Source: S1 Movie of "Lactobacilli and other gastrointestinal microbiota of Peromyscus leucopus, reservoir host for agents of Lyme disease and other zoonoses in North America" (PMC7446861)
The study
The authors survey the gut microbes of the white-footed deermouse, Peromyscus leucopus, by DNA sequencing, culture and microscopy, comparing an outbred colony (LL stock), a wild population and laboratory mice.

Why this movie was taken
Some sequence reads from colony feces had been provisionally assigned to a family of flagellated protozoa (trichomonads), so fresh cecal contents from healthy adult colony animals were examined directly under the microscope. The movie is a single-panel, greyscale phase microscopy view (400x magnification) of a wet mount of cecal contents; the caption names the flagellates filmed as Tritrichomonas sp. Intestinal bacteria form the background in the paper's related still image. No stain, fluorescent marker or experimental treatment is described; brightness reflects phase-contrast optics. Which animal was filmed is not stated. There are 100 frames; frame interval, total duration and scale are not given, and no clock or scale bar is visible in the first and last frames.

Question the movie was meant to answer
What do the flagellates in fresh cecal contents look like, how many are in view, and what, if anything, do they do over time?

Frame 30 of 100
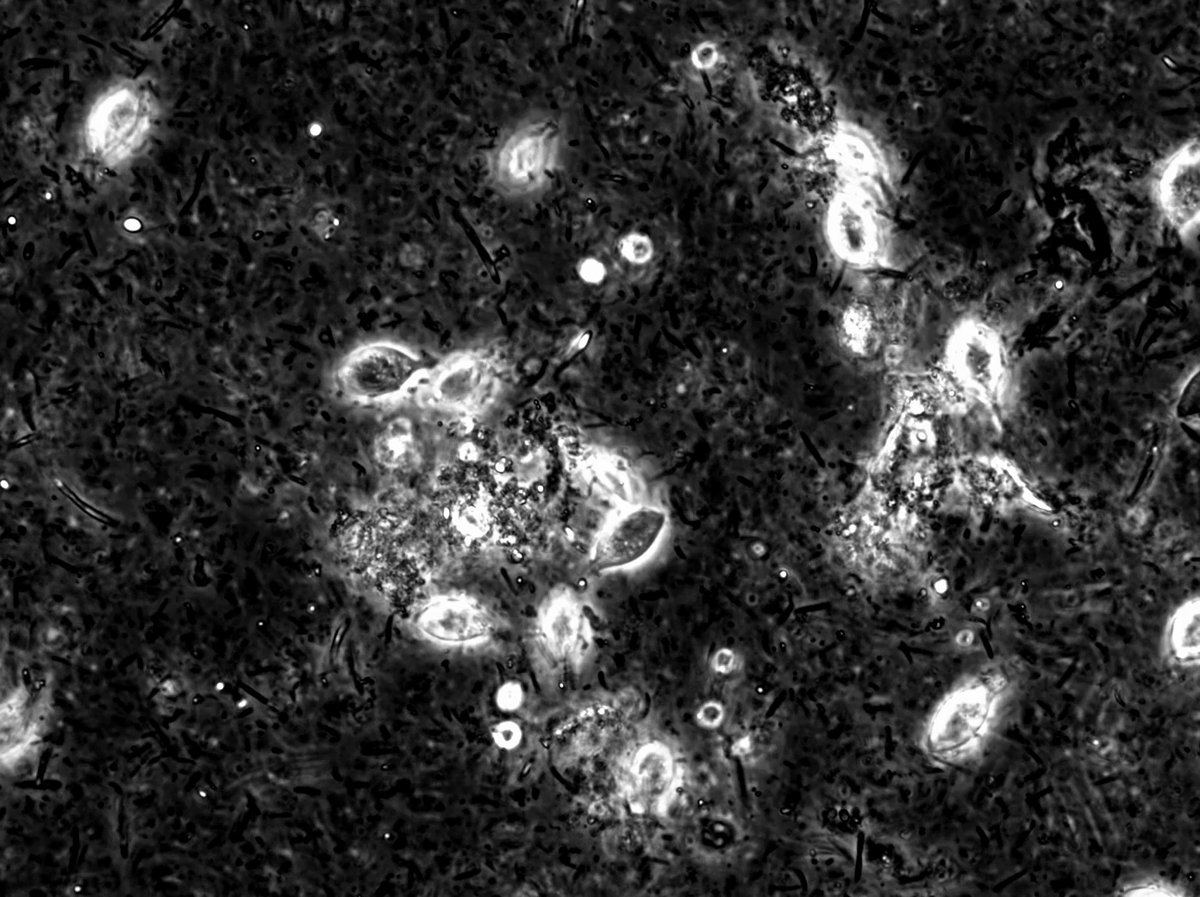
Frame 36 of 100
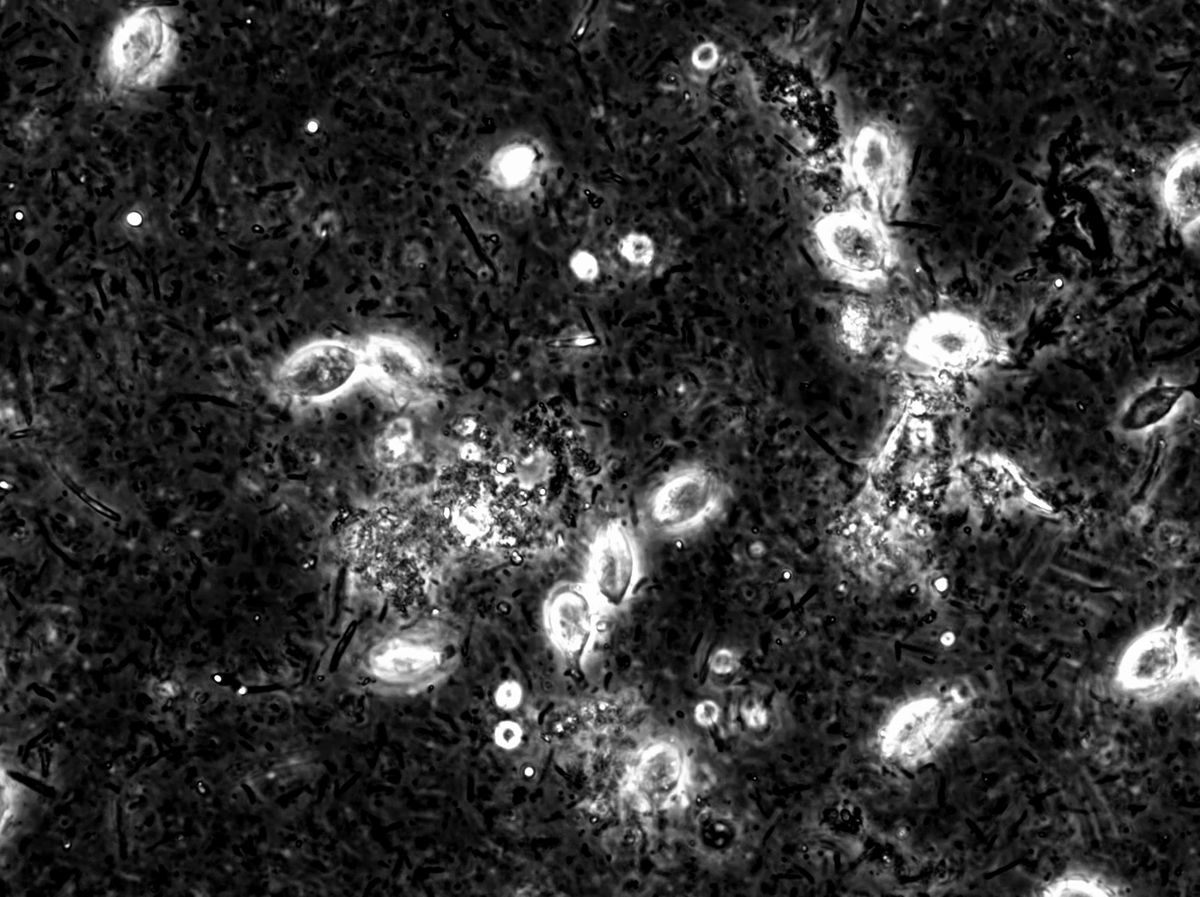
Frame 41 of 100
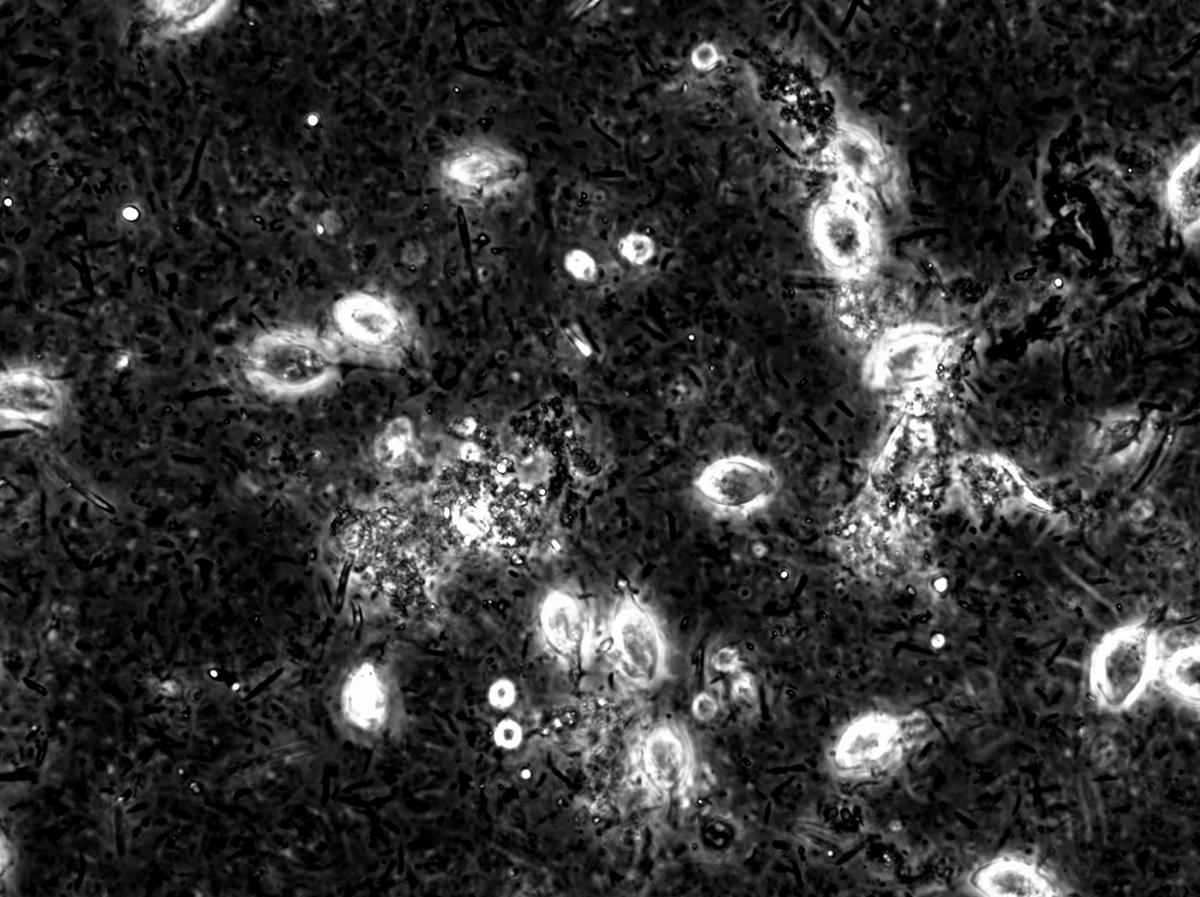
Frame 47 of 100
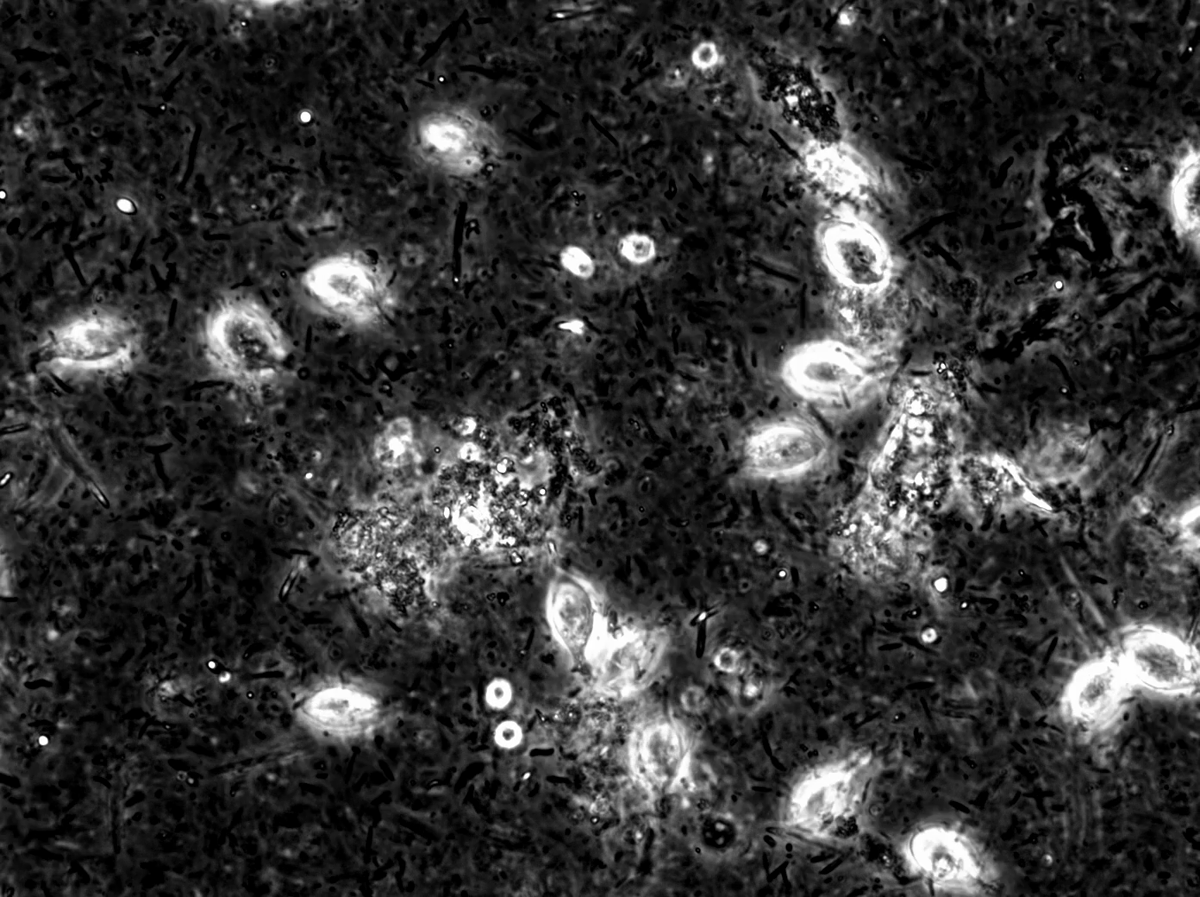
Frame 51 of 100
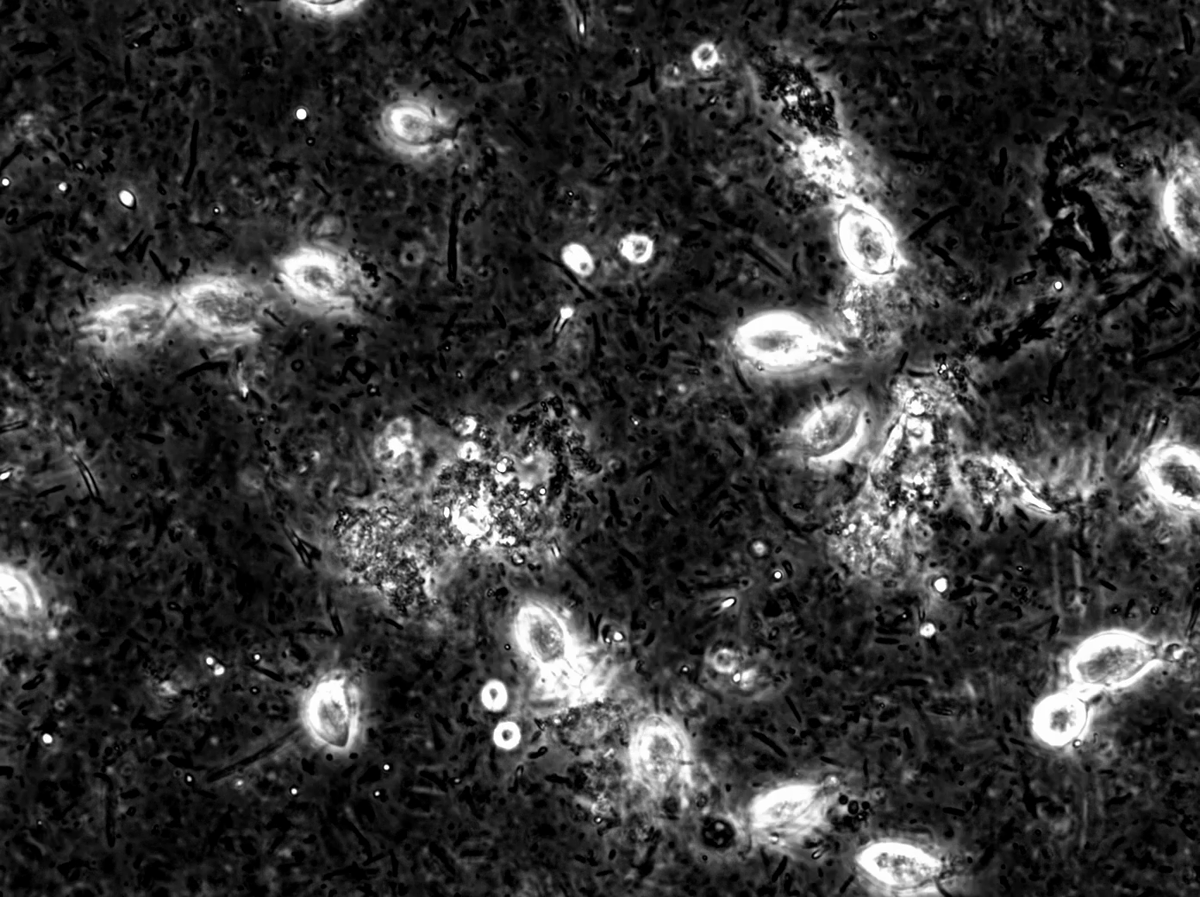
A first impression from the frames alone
A free swimmer becomes anchored by its rear tip and stays to the end. Seen: this cell swims freely early on. From about frame 28 it stays below the clump while its body swings and its outline changes. Its narrow, dark, debris-bearing end usually points the same way and keeps nearly the same place (clearest in frames 51-68 and 80-91), even when neighbours slide past. Known: trichomonads project an axostyle from the rear. Inference: the tip is tethered to debris, mucus or glass while the flagella keep working, which would be a swimming-to-sessile switch caught in one cell. Grazing in place or declining health are alternatives.

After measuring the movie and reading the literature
Gut flagellate stays put; no switch seen
One flagellate in deermouse gut contents stays in a small patch beside debris, apparently from the first frame, so no change from swimming to anchored is seen, and measurements do not settle whether its tail is what is held.

Two tests came out against the finding. The claim needs a cell that first swims and then stops, and a tail tip that moves much less than the body. Neither is shown as described.

The dark narrow end of this cell is already at (553,682) in frames 1-12, scattering by under 4 px, and at (560,684) when the crowd parts in frames 26-31. In between, two swimmers enter and leave while a blurred lower cell keeps its narrow end nearby. That continuity is judged by eye, so an exchange of cells is unlikely but possible. No swimming-to-sessile switch is seen.

In the windows the first reader thought clearest, the tip is not clearly steadier. The tip/body ratio is 1.21 in frames 56-68, and 0.85 in 80-91 with a range spanning 1. It is steadier in frames 26-37 (0.50), and over 56-94 as a whole (0.71), but hand-marking error of a few pixels weakens the late comparison. Neighbouring cell B, measured automatically in 100 frames, swings about its body centre rather than its tail. A tail tether in cell A is therefore possible, about even odds, and is not established for any other cell.

What does stand is residence. Over 12 frames the cell moves 11-12 px, while most clear swimmers go roughly 70-134 px, without stage drift. All four cells examined, chosen because they stay, remain for the length of the movie (a check for B-D). One of the others lies beside the same debris and two along a fibrous strand. Local trapping in sticky digesta or mucus, with or without the tail as the point of hold, is the best account. Threads run from the tip in some frames, but whether they bear load, what they are made of, and whether the axostyle is involved are untested. The cell still moves and changes outline at the end, which argues against death; flagellar beat is not resolved.

The source paper reports only numerous motile flagellates. Its Fig 5 shows tails touching bacteria and threads, without comment. Rear anchoring is already described for Trichomonas vaginalis (PMC12500116). What would remain new is a live example in a deermouse Tritrichomonas, and that depends on a tail hold which this movie does not settle. I score it as ordinary.

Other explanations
(1) Passive trapping by mucus, debris or glass, without tail-specific attachment: about 35%. For: other residents sit by debris or a strand, cell B shows no tail pivot, tip and body move alike in frames 56-68. Against: the tip is clearly steadier in frames 26-37.
(2) Swimming-to-sessile switch near frame 28: about 5%. For: the cell is easier to isolate then, and identity in frames 12-26 is by eye. Against: a cell with its tip within about 10 px of the same place in frames 1-12.
(3) Voluntary station-keeping or grazing: about 7%. For: it lies among bacteria. Against: orientation is restricted; no ingestion is visible. Untested.
(4) Dying or weakened cell: about 3% as the main cause. Against: it moves and changes outline to frame 100. Viability untested.
(5) Stage drift or repeated frames: excluded by registration and even frame differences.
(6) Held end is the front: unlikely, by eye.
Retention of either kind (best explanation or rival 1) sums to about 85%.

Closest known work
NEAREST: PMC12500116 (opened), Trichomonas vaginalis by SEM: says previous studies show anchoring to host surfaces by the posterior region, including axostyle and uropod-like projections, and shows posterior and axostylar filaments that seem involved in adhesion. Same: rear anchoring in a trichomonad. Differs: another genus, fixed cells, host cells or coated coverslips. What would be new here is only a live Tritrichomonas example in deermouse cecal contents, and the tail hold is unproven.
PMC8630684 (opened): T. foetus and T. vaginalis adhering to coated coverslips, amoeboid, with flagellar swellings; no tail tether in the passages read.
PMC6005970 (opened): T. muris morphology with axostyle; no attachment in the passages read.
PMC10944700 (opened): T. musculus life cycle and adhesin expression; no live tethering in the passages read.
PMC4406492 (opened): T. vaginalis co-culture; no axostyle passages found.
PMC10032539 (not opened, abstract opening): Trypanosoma cruzi nanotubule attachment under flow; different lineage.

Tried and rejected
Threshold segmentation of cell A merged with neighbours. The first body-centre finder jumped to neighbours (around frames 8-12, 38-47, 53-55, 95-98), so its body numbers were dropped. In a check the body centre was sought at a set distance from the hand-marked tip, which couples the two; the independent fixed-window check gave no tip advantage in 56-68, a modest one in 80-91, and 10.7 vs 16.8 px over 56-94, where passing neighbours may inflate the body value. Automatic greedy tracks include static debris; only clear movers served as controls. Cell A's centroid SD in a check may be inflated by visitors and was not used. Two bright drops also shift by up to about 35 px, so slow creep is not special to the tip. Tips of C and D were viewed in every fourth frame but not measured; D shows no consistent tail hold by eye. Two scripts failed on an overwritten file. Ten searches gave no direct match.

